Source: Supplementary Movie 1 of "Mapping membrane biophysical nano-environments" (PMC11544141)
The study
The authors use di-4-ANEPPDHQ, a dye whose emission colour depends on how tightly the surrounding membrane lipids are packed (shorter wavelengths in more ordered membrane). Dye molecules in solution insert into the membrane, and individual molecules are localised by single-molecule microscopy (PAINT). The ratio of light in two colour channels gives a membrane-order value for each molecule.

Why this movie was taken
It is an example of the raw two-channel recording, with a no-dye comparison. Live rat mammary fibroblasts (RAMA27) are filmed under 488 nm HiLo illumination, with focus on the apical membrane. Top row (A, B): cells with no dye. Bottom row (C, D): a region of cells with free dye in the medium (80 nM in the methods). Left panels (A, C): 505-600 nm channel; right panels (B, D): >640 nm channel. Grayscale is inverted and rescaled, so darker means more light. Camera exposure was 50 ms per frame; how the movie's frames map onto the full recording (10,000 frames, about 8 min) is not stated. No clock is printed. Scale bar 5 µm.

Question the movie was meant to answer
What signal appears in each colour channel with and without the dye, and how do the channels compare?

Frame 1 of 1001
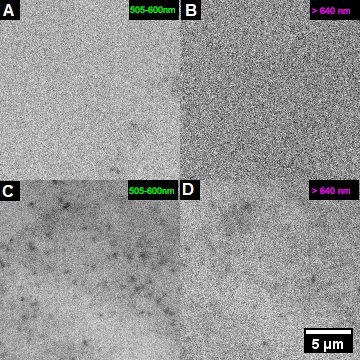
The plasma membrane of a living RAMA27 fibroblast is a fluid sheet of lipids and proteins whose packing varies from place to place with cholesterol, saturated lipids and proteins. Di-4-ANEPPDHQ reports that environment. The amphiphilic dye is known to be dim in water and to brighten once it inserts among lipids, and its emission shifts to shorter wavelengths in ordered, cholesterol-rich membrane. In other work the shift tracks cholesterol and the membrane's electrical dipole potential more closely than packing alone (PMC5802044, PMC13112443), so colour is an indirect reading of order. Fresh molecules arriving from the medium should keep sampling the apical membrane.

In this frame the dye is already in the cells. Dozens of compact spots stand out at 505-600 nm, probably single molecules or small groups, above an uneven haze likely from out-of-focus or fast-moving dye and autofluorescence. Far fewer spots clear the noise beyond 640 nm, but several, including one beside a diffuse patch, match the position of spots in the shorter channel, as expected if the same emitters feed both. Undyed cells give only a few faint compact smudges at 505-600 nm, perhaps autofluorescent vesicles, and nothing distinct beyond 640 nm. The channel imbalance alone does not prove an ordered membrane, because filter bands and panel rescaling also shape it.

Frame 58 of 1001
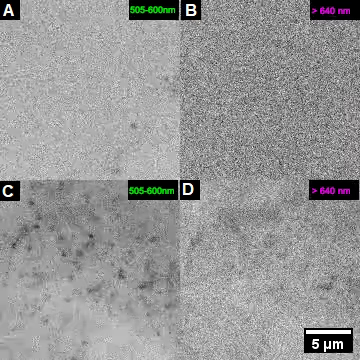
Dye molecules keep turning over in the apical membrane while the membrane as a whole stays labelled. Almost none of the compact spots at 505-600 nm keeps its original place, yet dozens are still present, so losses are being roughly matched by arrivals. Spots probably vanish as molecules bleach, return to the medium or diffuse away within the fluid bilayer, and fresh dye replaces them; sampled positions cannot separate these routes.

Arrivals are not spread evenly. Over these frames they fall about five times more often on a thin curved line that bounds the densest labelling than on equal strips to either side. That line is probably the cell's edge or a membrane fold, where more membrane lies in the optical section. Two sites do not turn over: one in a paler area and one outside the curved line stay lit in both bands, as a fixed structure would.

Undyed cells hold several faint 505-600 nm puncta in place, which fits autofluorescent vesicles and shows what dye exchange is not. Beyond 640 nm the dyed spots also come and go, and one elongated cluster now matches a cluster in the shorter channel. Spots stay very sparse in the paler area, perhaps where the membrane leaves the focal plane or the cell ends. Compression smooths this frame, so faint spots are hard to count.

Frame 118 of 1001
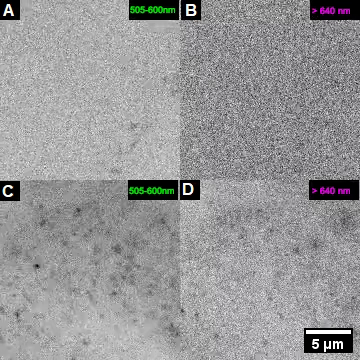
Dye exchange continues at the apical membrane, and single emitters now show that they do not all divide their light the same way. Most prominent spots at 505-600 nm are again in new places. Several, including one at the edge of the view and a cluster in the interior, have clear counterparts beyond 640 nm. The sharpest short-wavelength spot has none that rises above the noise. A dye molecule in ordered membrane would shift its emission this way, but low photon counts, panel rescaling or a non-dye emitter could give the same result. One spot cannot be read as an ordered domain; the method relies on pooling many.

The paler area is a band with labelled membrane on both sides: transient spots appear beyond it as well as in the densely labelled interior. Its core stays nearly empty apart from the one fixed site that shines in both bands. Dye in the medium should reach the band too, so it probably lacks membrane in focus, and dye sticking to bare glass cannot be common there. Undyed cells keep their faint fixed short-wavelength puncta and stay blank beyond 640 nm, which supports dye as the source of the transient spots.

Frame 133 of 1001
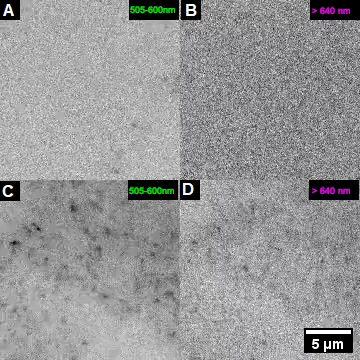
Single dye molecules at the apical membrane stay detectable only briefly. The sharp 505-600 nm spot that lacked a long-wavelength partner is gone within three movie frames, and the other prominent spots appear and fade just as quickly while the overall density stays similar. Bleaching, escape to the medium and lateral diffusion could each end a spot. Lipid probes in fluid membranes typically move at about 1 µm²/s, enough to travel roughly half a micrometre in one 50 ms exposure, so some smeared spots, such as the streak near the paler area, may be moving molecules.

The three strongest short-wavelength spots now all have counterparts beyond 640 nm, so they emit in both bands. All three lie on or within about 0.8 µm of the curved line where arrivals concentrate, as expected if a cell edge or fold stacks more membrane into the optical section. Another spot shows the opposite balance, distinct beyond 640 nm but faint at 505-600 nm. That could reflect looser, more hydrated lipids, though noise could also produce it. The undyed cells keep only their fixed short-wavelength puncta.

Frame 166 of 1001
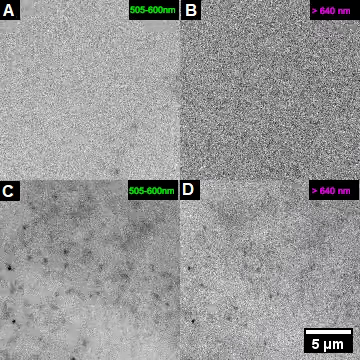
Dye molecules still turn over across the apical membrane, and the spread in how individual emitters divide their light now looks more real. The two sharpest short-wavelength spots near the edge of the view both have tight partners beyond 640 nm, so those emitters shine in both bands. Over the interval, however, a few brief, compact spots stand out beyond 640 nm with little or no match at 505-600 nm. This strengthens the earlier hint of an opposite balance, because such dense spots are unlikely to be noise alone. Loosely packed, hydrated lipids would produce it, though a long-wavelength contaminant could too.

The paler band remains in the same place while spots on both sides of it change, so its sparse labelling probably follows cell shape or focus, not dye loss.

Undyed cells show faint short-wavelength puncta in fixed places whose visibility fluctuates from frame to frame; nothing distinct appears beyond 640 nm.

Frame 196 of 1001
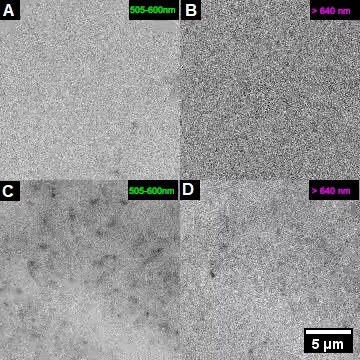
Dye exchange at the apical membrane continues with no net change. The two sharp edge emitters from the last note have gone within five movie frames, and new spots have come and gone since, while overall labelling holds. This fits replenishment from the medium roughly balancing bleaching and escape. The haze still thins across the paler area, as membrane geometry or focus would predict.

Emitters again divide their light unevenly. The strongest spot beyond 640 nm overlaps only one end of a longer, softer patch at 505-600 nm. A single molecule moving during the exposure should blur similarly in both channels, so the patch may hold neighbouring molecules with different spectra, although noise could hide part of a matching streak. A second, weaker pair coincides well, whereas several clear short-wavelength spots have no distinct long-wavelength partner. Differences in local lipid packing remain possible, but limited photons prevent a reading from any one molecule.

Undyed cells keep two faint, flickering short-wavelength smudges in place.

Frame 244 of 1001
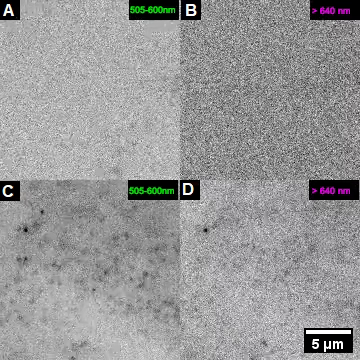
Dye exchange carries on at the apical membrane, but two emitters now behave differently from the fast-moving majority. One is absent at frame 228, appears by frame 236 and holds the same position to within about 0.1 µm at frame 244, sharp in both channels. It sits on the curved line where arrivals concentrate. A dye molecule diffusing freely in the bilayer should wander off, so this one is probably held back, perhaps in a confined membrane structure, a vesicle or a small aggregate. Repeated dye binding at one site is also possible.

The second lies beside the same line, about 2.5 µm away, and has been there since about frame 239. It is sharp at 505-600 nm with no signal beyond 640 nm in any view, so its imbalance is not one frame's noise. A compact spot at frame 237 shows the opposite: it is strong beyond 640 nm with no clear short-wavelength match, then disappears. These opposite cases fit varied membrane order, though contaminants could mimic it.

Undyed cells keep only weak short-wavelength puncta and show no distinct spots beyond 640 nm.

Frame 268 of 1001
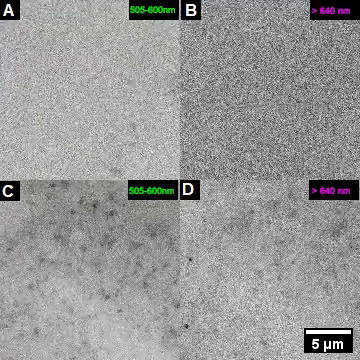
The apical membrane keeps exchanging dye, and the emitter that had held its position is gone from both channels by frame 248. Its joint loss fits one source feeding both bands, and its short stay argues against a lasting dye-filled structure, although bleaching, release and renewed diffusion remain possible endings. Its short-wavelength neighbour lasts longer: it stays in view until about frame 259 and drifts roughly 0.9 µm near the curved line, still with no signal beyond 640 nm. A single free dye molecule should have travelled farther in those 20 frames, so a slowly moving vesicle, an aggregate or an autofluorescent granule is likely.

Other emitters keep arriving. A strong short-wavelength spot beside the paler area at frame 248 has no clear partner, whereas prominent spots at frames 256 and 264 have weaker long-wavelength counterparts. The current frame shows the opposite extreme: two sharp emitters beyond 640 nm lack distinct matches at 505-600 nm. Loosely packed, hydrated lipids could favour this emission, but such a complete imbalance could equally come from contaminants, dye in an unusual environment or a partner too dim to detect.

The haze still thins across the paler area, and undyed cells keep only their faint short-wavelength puncta.

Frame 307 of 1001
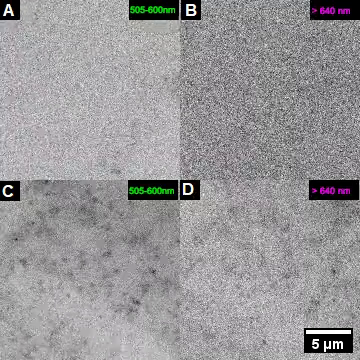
Dye exchange at the apical membrane continues without clear net gain or loss, and most of the brightest emitters in this interval shine in both bands. A strong spot beyond the paler band at frame 281 has a weaker partner beyond 640 nm, and one farther out is strong in both at frame 301; each is soon gone. Dye clearly binds on that side of the band, probably in another stretch of membrane.

The frame 301 emitter lies within about 0.2 µm of one of the two long-wavelength-only spots from frame 268, and a weaker pair lit there at frame 273. The same site also flashed in both bands at frame 103. Nothing lasts there between flashes, so repeated binding at one favourable site, with a changing colour balance, now looks likelier than chance.

Now a sharp emitter and a looser cluster have matching signals beyond 640 nm, while another compact short-wavelength spot has no clear partner. More ordered membrane could favour that balance, as could too few photons. Undyed cells keep only their flickering short-wavelength puncta.

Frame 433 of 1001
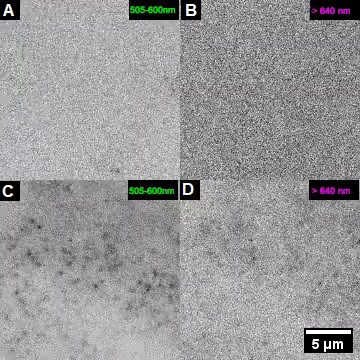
Dye exchange at the apical membrane continues with slightly fewer spots than at the start, and this interval gives a cleaner comparison of individual emitters. At frame 370 two sharp short-wavelength spots sit about 3 µm apart. The stronger holds its place from about frame 357 to 371 with only a weak signal beyond 640 nm, about a fifth of its short-wavelength contrast, while its brief neighbour is equally strong in both displays. Low photon counts explain this poorly, because the brighter, longer-lived spot is the unbalanced one. More ordered membrane around that molecule could shift its emission, though a non-dye emitter still could too. At frame 328 the balance is reversed: an intense long-wavelength spot has only a modest match at 505-600 nm.

Both frame 370 emitters are gone by frame 391, when a new emitter shines clearly in both bands. Many short-wavelength spots now flank the paler area, and a few have weak counterparts beyond 640 nm. Such clustering could be chance arrivals, since spots keep redistributing. Undyed cells show no distinct long-wavelength spots, and one of their fixed puncta has dimmed by more than a third, as bleaching autofluorescence would.

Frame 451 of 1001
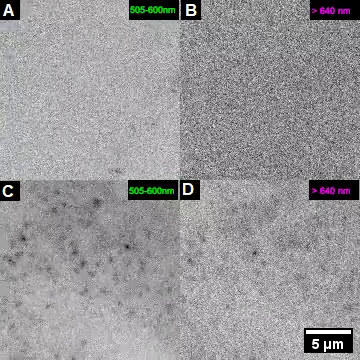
Dye exchange at the apical membrane again reshuffles the labelled sites without changing overall labelling, but two emitters now outlast the fast-moving majority. Both are absent at frame 445, appear by frame 448 and stay within about 0.3 µm of their positions at frame 451. They divide their light differently: the strongest 505-600 nm spot has only a weak partner beyond 640 nm, while the other, the sharpest long-wavelength spot, has a weaker short-wavelength match. Holding position suggests confinement, adhesion to a surface or repeated binding at one site. An imbalance that repeats is harder to blame on noise, so differing membrane order is plausible, though a non-dye emitter is not excluded.

Elsewhere turnover is faster. A frame 436 emitter bright in both bands is gone from the long-wavelength channel by frame 439. The cluster flanking the paler area at frame 433 has largely dispersed, favouring chance arrivals over a lasting dye-rich domain. Undyed cells keep their fixed short-wavelength puncta and show nothing distinct beyond 640 nm.

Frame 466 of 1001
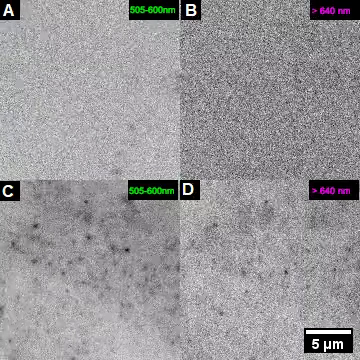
One emitter now stays put while dye exchange continues around it. The strong 505-600 nm spot from the last note is present in every view from frame 451 to 466 and wanders only about 0.4-0.5 µm. At the lipid-probe mobility typical of fluid membranes, a free molecule should travel well over a micrometre in that time, even at 50 ms per movie frame. Confinement, a slowly moving vesicle or aggregate, or repeated binding at one site is therefore likelier, and such long survival makes a single free dye molecule less likely.

Its weak partner beyond 640 nm moves with it and is clearest at frames 459-461, so one source feeds both bands at a steady short-wavelength bias. That bias could reflect ordered lipids or a non-membrane environment.

The other lingering emitter is gone by frame 456. At frame 461 a brief spot on the far side of the paler band shines in both bands. Undyed cells still show only faint short-wavelength puncta.

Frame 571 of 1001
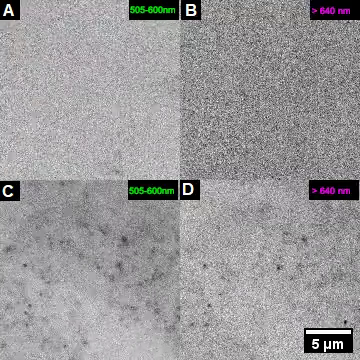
Dye exchange goes on at the apical membrane, and the long-lived emitter from the last note is lost by frame 467. Two others then hold still at the same time, about 6 µm apart, and give opposite readings. One stays at its site from frame 467 to 477, strong at 505-600 nm and nearly absent beyond 640 nm. The other, from about frame 473 to 481, is stronger beyond 640 nm in every view. Because both balances repeat frame after frame, photon noise cannot explain them. Different membrane order around the two is plausible, but a non-dye emitter or an aggregate could also differ in colour. The first lies almost 4 µm from the lost emitter, too far for slow drift to link them.

Later emitters again vary. A strong short-wavelength spot at frame 536 has little beyond 640 nm, whereas the strongest at frame 553 has a modest partner. At frame 571 the most intense short-wavelength emitter and two compact ones beside the paler area have clear long-wavelength partners, and one of those two then holds its place. Another is strong beyond 640 nm but weak at 505-600 nm. The paler area persists, and undyed cells keep only faint short-wavelength puncta.

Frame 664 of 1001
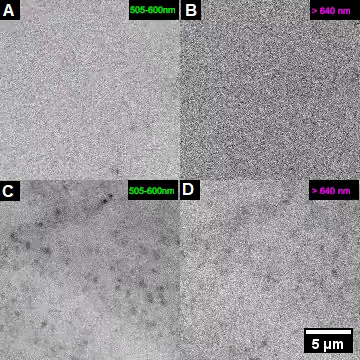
Dye exchange at the apical membrane continues, and short-wavelength emitters now light up along a diagonal band several micrometres long. The band runs on or within about 0.7 µm of the curved line where arrivals have concentrated since the start. Over this interval that line again collects about five times as many emitters as strips to either side, in both channels. The band is therefore probably dye binding along a lasting cell edge, fold or ridge, seen when many molecules sit on it at once. Only weak signals match its brightest pair beyond 640 nm.

One of that pair lies within about 0.5 µm of a frame 649 emitter that shone in both bands, as repeated arrivals on one structure would give.

Individual emitters remain short-lived. At about frame 601 a sharp short-wavelength spot has a strong long-wavelength partner, while a slightly stronger neighbour has only a weak one, again consistent with varied membrane order but not proof of it. At frame 617 a sharp emitter shines in both bands, and it is gone by frame 633. Undyed cells keep only faint short-wavelength puncta.

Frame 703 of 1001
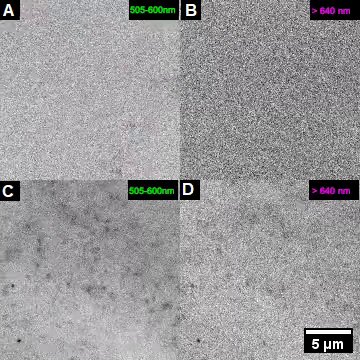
Dye exchange at the apical membrane dims the diagonal band within a few frames, but the structure beneath it remains. No continuous line shows at frame 671, yet spots return along the same course by frames 695-697, when it is lit about as strongly as at any time so far. A chance alignment should not recur in one place. The band is better explained as an edge or fold of membrane that is always there and becomes visible only when several molecules bind it together.

Two sharp emitters now sit about 6 µm apart on the far side of the paler band, and neither was evident at frame 697. One is strong in both bands and the other also has a clear partner beyond 640 nm. Their compactness suggests they moved little during the exposure, perhaps because they are confined. The softer streaks elsewhere may be moving or neighbouring molecules. At frame 697 the strongest short-wavelength spot, on the curved line, had no long-wavelength partner, again consistent with varied membrane order but not proof.

Undyed cells keep only faint short-wavelength puncta, and one of them has now faded out, as expected for bleaching autofluorescence.

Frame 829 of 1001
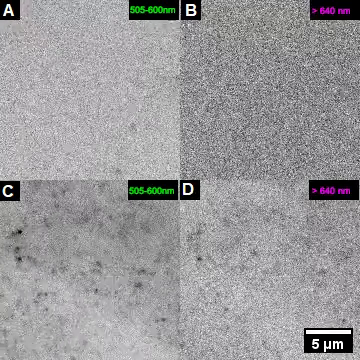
Dye exchange at the apical membrane again picks out the curved line at the edge of the dense labelling. Over this interval it receives four to five times as many emitters as strips just inside it. Spots at frames 766, 808 and 829 fall within about 0.5 µm of each other there, with only weak signal at frame 787. Repeated binding along a cell edge or fold explains this better than chance, because the whole line, not one point, is favoured.

An emitter just inside the line lasts from about frame 799 to 811 and drifts under 1 µm. It is clear at 505-600 nm throughout, with no measurable signal beyond 640 nm even when those views are averaged. Such a complete imbalance would be extreme for dye in ordered membrane, so a non-dye emitter is a serious alternative.

At frame 829 three short-wavelength emitters lie along about 3 µm, one on the line and two inside it. The lowest has a clear partner beyond 640 nm, while the strongest has only a weak one. At frame 787 an intense long-wavelength spot shows the opposite balance. Both sharp emitters of the last note are gone by frame 724. Undyed cells keep only faint short-wavelength puncta.

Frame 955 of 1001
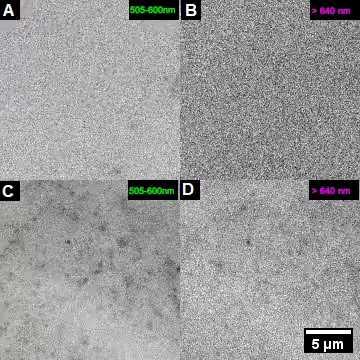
Dye exchange at the apical membrane keeps refilling the curved line, which again collects at least five times as many emitters as strips to either side. The sharp trio is gone by frame 850, but strong emitters return within about 0.5 µm of its brightest member at frames 911 and 945. The site is therefore favoured repeatedly, as a lasting membrane edge or fold would be, even though each emitter is brief.

The fixed site inside the paler band also changes. A short-wavelength emitter lingers beside it from about frame 849 to 891, drifting roughly 0.5 µm, and from frame 911 to 923 the site itself flares at 505-600 nm with little change beyond 640 nm. Something there can hold emitters in place, perhaps a trapped membrane remnant or vesicle, or it brightens by its own autofluorescence.

At frame 913 two sharp emitters also appear about 2 µm apart on the far side of the band, only one with a clear long-wavelength partner. The sharpest emitter now, in the interior, shines in both bands at the same place, while broader short-wavelength patches nearby, perhaps moving or neighbouring molecules, lack distinct partners. Undyed cells keep only very faint short-wavelength puncta and show nothing distinct beyond 640 nm.

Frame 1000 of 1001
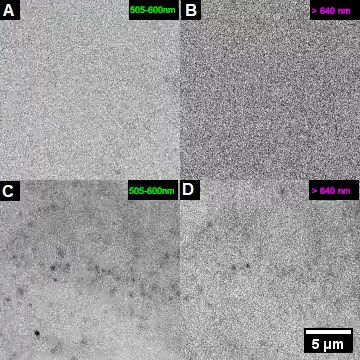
Dye exchange at the apical membrane continues to the end of the recording, so the medium still supplies fresh molecules as others bleach, leave or diffuse away. The balance is not perfect: about a quarter fewer bright spots are now present at any moment than at the start, and the haze has thinned slightly, so loss modestly outpaces arrival or background dye and autofluorescence are bleaching. A chain of short-wavelength emitters about 2-3 µm long at frame 977 lies inside the cell, away from the curved line, and is gone by frame 985, as expected for moving or neighbouring molecules. Strong emitters at frames 985 and 993 have long-wavelength partners, then vanish.

Two emitters about 1.6 µm apart now shine in both bands with different balances: one is slightly stronger at 505-600 nm, its neighbour clearly stronger beyond 640 nm. Differing membrane order could explain this, as could photon noise. The sharpest short-wavelength spot, beyond the paler band, has no distinct partner and could be dye in ordered membrane or a contaminant.

Spots again border the paler area, so a membrane edge or focus limit there remains plausible. Undyed cells show only faint short-wavelength puncta, which supports dye as the main source of the transient spots.

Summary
The apical membrane of these fibroblasts is a fluid sheet that dye continually enters and leaves. Di-4-ANEPPDHQ is known to brighten among lipids and to emit at shorter wavelengths in ordered, cholesterol-rich membrane. Dye is present at frame 1. By frame 58 almost none of the prominent spots keeps its place, yet spots persist to the end, with about a quarter fewer bright ones at any moment. Arrivals therefore nearly, but not fully, balance losses, probably to bleaching, escape and diffusion; the movie does not separate these. Most emitters vanish within a few frames. A minority stay for 10-20 frames, such as those at frames 239-259 and 449-466, suggesting confinement, a vesicle, an aggregate or repeated binding. One structure lasts throughout: a thin curved line bounding the dense labelling keeps collecting emitters several times faster than its surroundings, probably a cell edge or fold. The diagonal band at frame 664 runs along it. A pale band stays almost free of spots, probably because no membrane is in focus there. Undyed cells stay nearly dark. Real times cannot be assigned because the movie's frame mapping is unstated.

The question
The movie answers what signal appears clearly, and how the channels compare partly. Without dye, cells show only several faint, fixed puncta at 505-600 nm, most of which slowly dim, and nothing distinct beyond 640 nm in single frames; averaging the whole movie reveals very weak counterparts to some puncta. With dye, many transient spots appear at 505-600 nm and fewer clear the noise beyond 640 nm. About three-quarters of clear long-wavelength spots have a short-wavelength match, against about a tenth by chance, and about 60% of the brightest short-wavelength spots have a clear long-wavelength partner, against a few per cent by chance. So the same emitters mostly feed both bands, and dim partners are often lost in noise. Some emitters nevertheless favour one band. The range fits varied membrane order but does not prove it: contaminants, cholesterol and membrane electric fields acting on the dye (PMC5802044), filter bands and panel rescaling also matter. No membrane-order value can be read by eye.

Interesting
1. The curved line is favoured in every fifth of the movie, in both bands. On average, emitters on it divide their light much like those in the interior, so more membrane in the optical section explains it better than a distinct lipid order. I am confident it is a real structure, unsure whether edge or fold. Imaging the same cell in depth, with a membrane marker, would test this.

2. Emitters that hold still repeat their colour balance for many frames: those at 239-259 and 799-811 show no detectable signal beyond 640 nm, while one at 473-481 is stronger there throughout. Photon noise cannot explain this. Very different local order is possible, but non-dye emitters are a serious alternative for the one-band cases. Photon-calibrated ratios of such tracks in dyed and undyed cells, and after cholesterol depletion, would separate these.

3. A fixed site inside the pale band stays lit in both bands from start to end, dims slowly, and flares at 505-600 nm at frames 911-923. It is stronger beyond 640 nm, relative to 505-600 nm, than the undyed puncta in this display, which hints at trapped dye. I am confident it persists, unsure of its identity. Filming the same cell before and after adding dye, plus cell-free dyed glass, would test this.

